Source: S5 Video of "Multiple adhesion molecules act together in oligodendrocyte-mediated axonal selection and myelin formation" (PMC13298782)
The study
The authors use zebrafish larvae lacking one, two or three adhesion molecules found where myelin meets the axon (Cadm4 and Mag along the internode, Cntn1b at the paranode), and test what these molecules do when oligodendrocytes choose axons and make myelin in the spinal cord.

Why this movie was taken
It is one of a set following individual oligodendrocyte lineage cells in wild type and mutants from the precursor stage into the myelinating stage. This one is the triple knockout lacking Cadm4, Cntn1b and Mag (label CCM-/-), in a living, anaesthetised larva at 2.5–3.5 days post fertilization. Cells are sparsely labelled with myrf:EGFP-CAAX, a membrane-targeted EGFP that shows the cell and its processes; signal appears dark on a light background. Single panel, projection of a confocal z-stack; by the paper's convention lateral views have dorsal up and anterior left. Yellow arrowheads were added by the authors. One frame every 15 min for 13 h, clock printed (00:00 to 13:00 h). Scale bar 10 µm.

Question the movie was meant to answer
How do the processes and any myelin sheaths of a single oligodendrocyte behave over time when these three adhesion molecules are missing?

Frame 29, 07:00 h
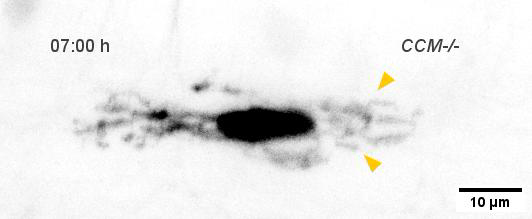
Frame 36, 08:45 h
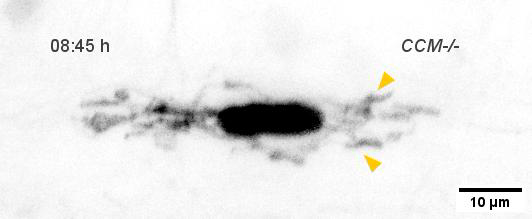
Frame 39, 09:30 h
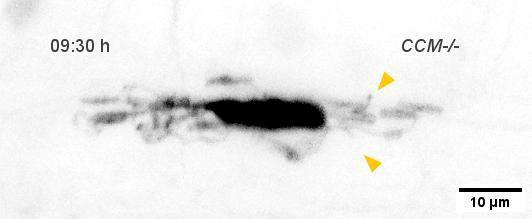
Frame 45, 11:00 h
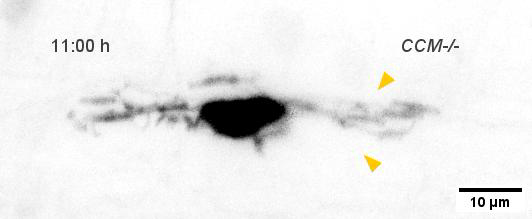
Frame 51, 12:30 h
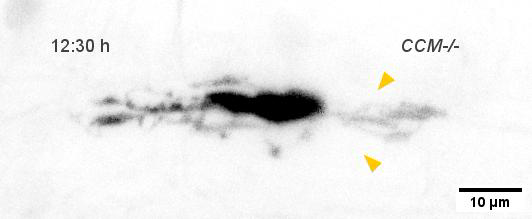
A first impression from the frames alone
Two likely nascent sheaths on separate tracks are lost in the same half hour while more distal neighbours stay. Seen: at 08:45 both arrowhead contacts are dense. By 09:15 the lower is gone and the upper is a faint remnant, yet the segments just posterior to them persist. Over the same interval the soma lengthens posteriorly and the dorsal segment becomes longer and denser. Known: oligodendrocytes normally prune many early ensheathments, so loss alone is not diagnostic. Inference: independent adhesion failure on two axons need not be synchronous. The near-coincidence suggests a shared upstream branch, a branch-level signal such as calcium, or membrane moved from these contacts to the soma and dorsal segment. With one pair of events it could be chance.

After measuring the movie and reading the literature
Two early myelin wraps vanish together, cause unproven
In one fish cell lacking three adhesion molecules, two young myelin wraps shrink to beads in the same 15-minute frame and are almost gone in the next; such cells lose wraps often enough that chance may explain it, but a shared branch has not been ruled out.

An oligodendrocyte tries many axons and lets most go. The first reader saw two young contacts, above and below the cell axis, disappear in the same half hour and asked whether something shared pulled them off. What decides that question (branch tracing in the raw stacks, a calcium reporter, loss times from many cells) cannot be tested here. This is one pair in one cell.

The disappearance is real. After correcting for jitter, from 08:45 to 09:15 the lower contact falls to about 9% of its signal and the upper to about 12%, while the segments just beyond hold steady. At 09:00 each is a bead, as in a retracting sheath of a double mutant. Both were young and had flickered in the preceding two hours.

Is the timing surprising? The paper's averages imply about six retractions per cell in this genotype. Six random losses give some pair within one frame 61-90% of the time. A pair on the same flank and in the same frame, which is what happened, is expected only 14-28% of the time. The authors also chose these contacts to mark, which favours striking examples. In two double-mutant movies with several marked contacts, losses are staggered (0 of 2 paired), but no other surviving triple-mutant cell was available. My automatic counts do not settle it: one detector mixes in branch movement and a stricter one missed the known losses.

A common root has some support. Just before the loss, a narrow bridge joins the lower contact to the tuft carrying the upper one, several-fold darker than the gap beside it, and it fades with the contact. In a flattened stack this may be overlap, every sheath needs a stalk, and the tuft with its distal sheaths survives.

Membrane transfer is weakly supported. The dorsal segment does brighten in the same frames, but it also rose earlier without such a loss; the soma is clipped and lengthens gradually; and the ventral web loses more than both contacts.

The paper presents these as retracting sheaths and reports the raised rate, plotted per cell in Fig 2J-L. I found no timing analysis. Wild-type oligodendrocytes lose 80-90% of ensheathments (PMC10198724) and retract some sheaths while growing others (PMC6912162).

Verdict: a true and already reported event. Chance is the likelier reading (about 65%), a shared branch or local signal the main alternative (about 27%).

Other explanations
1. Shared parent branch or local branch-level signal such as calcium (about 27%). FOR: in frame 36 a bridge at x 345-358 has minimum darkness 38.8 against 9.4, 15.0 and 6.2 in neighbouring columns (background about 0.4); it falls to 12.7 and 2.6 at frames 37 and 38. It joins the lower contact to the tuft that carries the upper one, and both bead in the same frame. AGAINST: any sheath needs a stalk into some tuft; overlap in projection is possible; the tuft and distal sheaths persist; there is no calcium reporter.
2. Membrane moved to the soma or dorsal segment (about 5%). FOR: the dorsal signal rises in the same frames and remains high. AGAINST: the soma is clipped to black, so no budget is possible; its growth has no step; the dorsal signal also rose at frame 29 with no such loss; the ventral web loses more than both contacts.
3. Drift, focus or depth (about 3%). AGAINST: neighbours stay and a bead stage is seen.

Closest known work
Nearest: PMC13298782 (source, opened): the same two retractions and the raised rate in this genotype; timing between sheaths not found.
PMC10198724 (opened, passages): wild-type zebrafish cells lose about 80-90% of ensheathments, re-wrap the same axon domains, and losses per frame are plotted; no test of paired loss in the passages read.
PMC6912162 (opened, passages): single cells retract some sheaths while growing others, read as distinct local interactions; different molecule.
PMC7523326 (opened, passages): pruning depends on axon subtype.
PMC10767123 (opened, passages): describes local calcium transients in individual nascent sheaths.
Left as new: only the same-frame collapse of two neighbours, n = 1 pair, cause unknown.

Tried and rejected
Membrane budget: not possible, soma saturated (2,437 px at frame 36) and its halo enters nearby boxes. First loss detector: finds both contacts but also moving branches; after frame 25 it gives 18-23 losses here, 6-12 in wild type, 11-16 in S3 and 3-4 in S4. The low S4 count conflicts with that mutant's high published retraction, so it is not a sheath count. Stricter sheath-only detector: failed its positive control. Whole-field artefact: rejected. My first draft leaned on the first detector and put chance at 75%; the same-flank, same-frame null and the bridge lowered it to 65%. Searches gave no paper on coincident sheath loss among the titles and openings shown; a limited search.

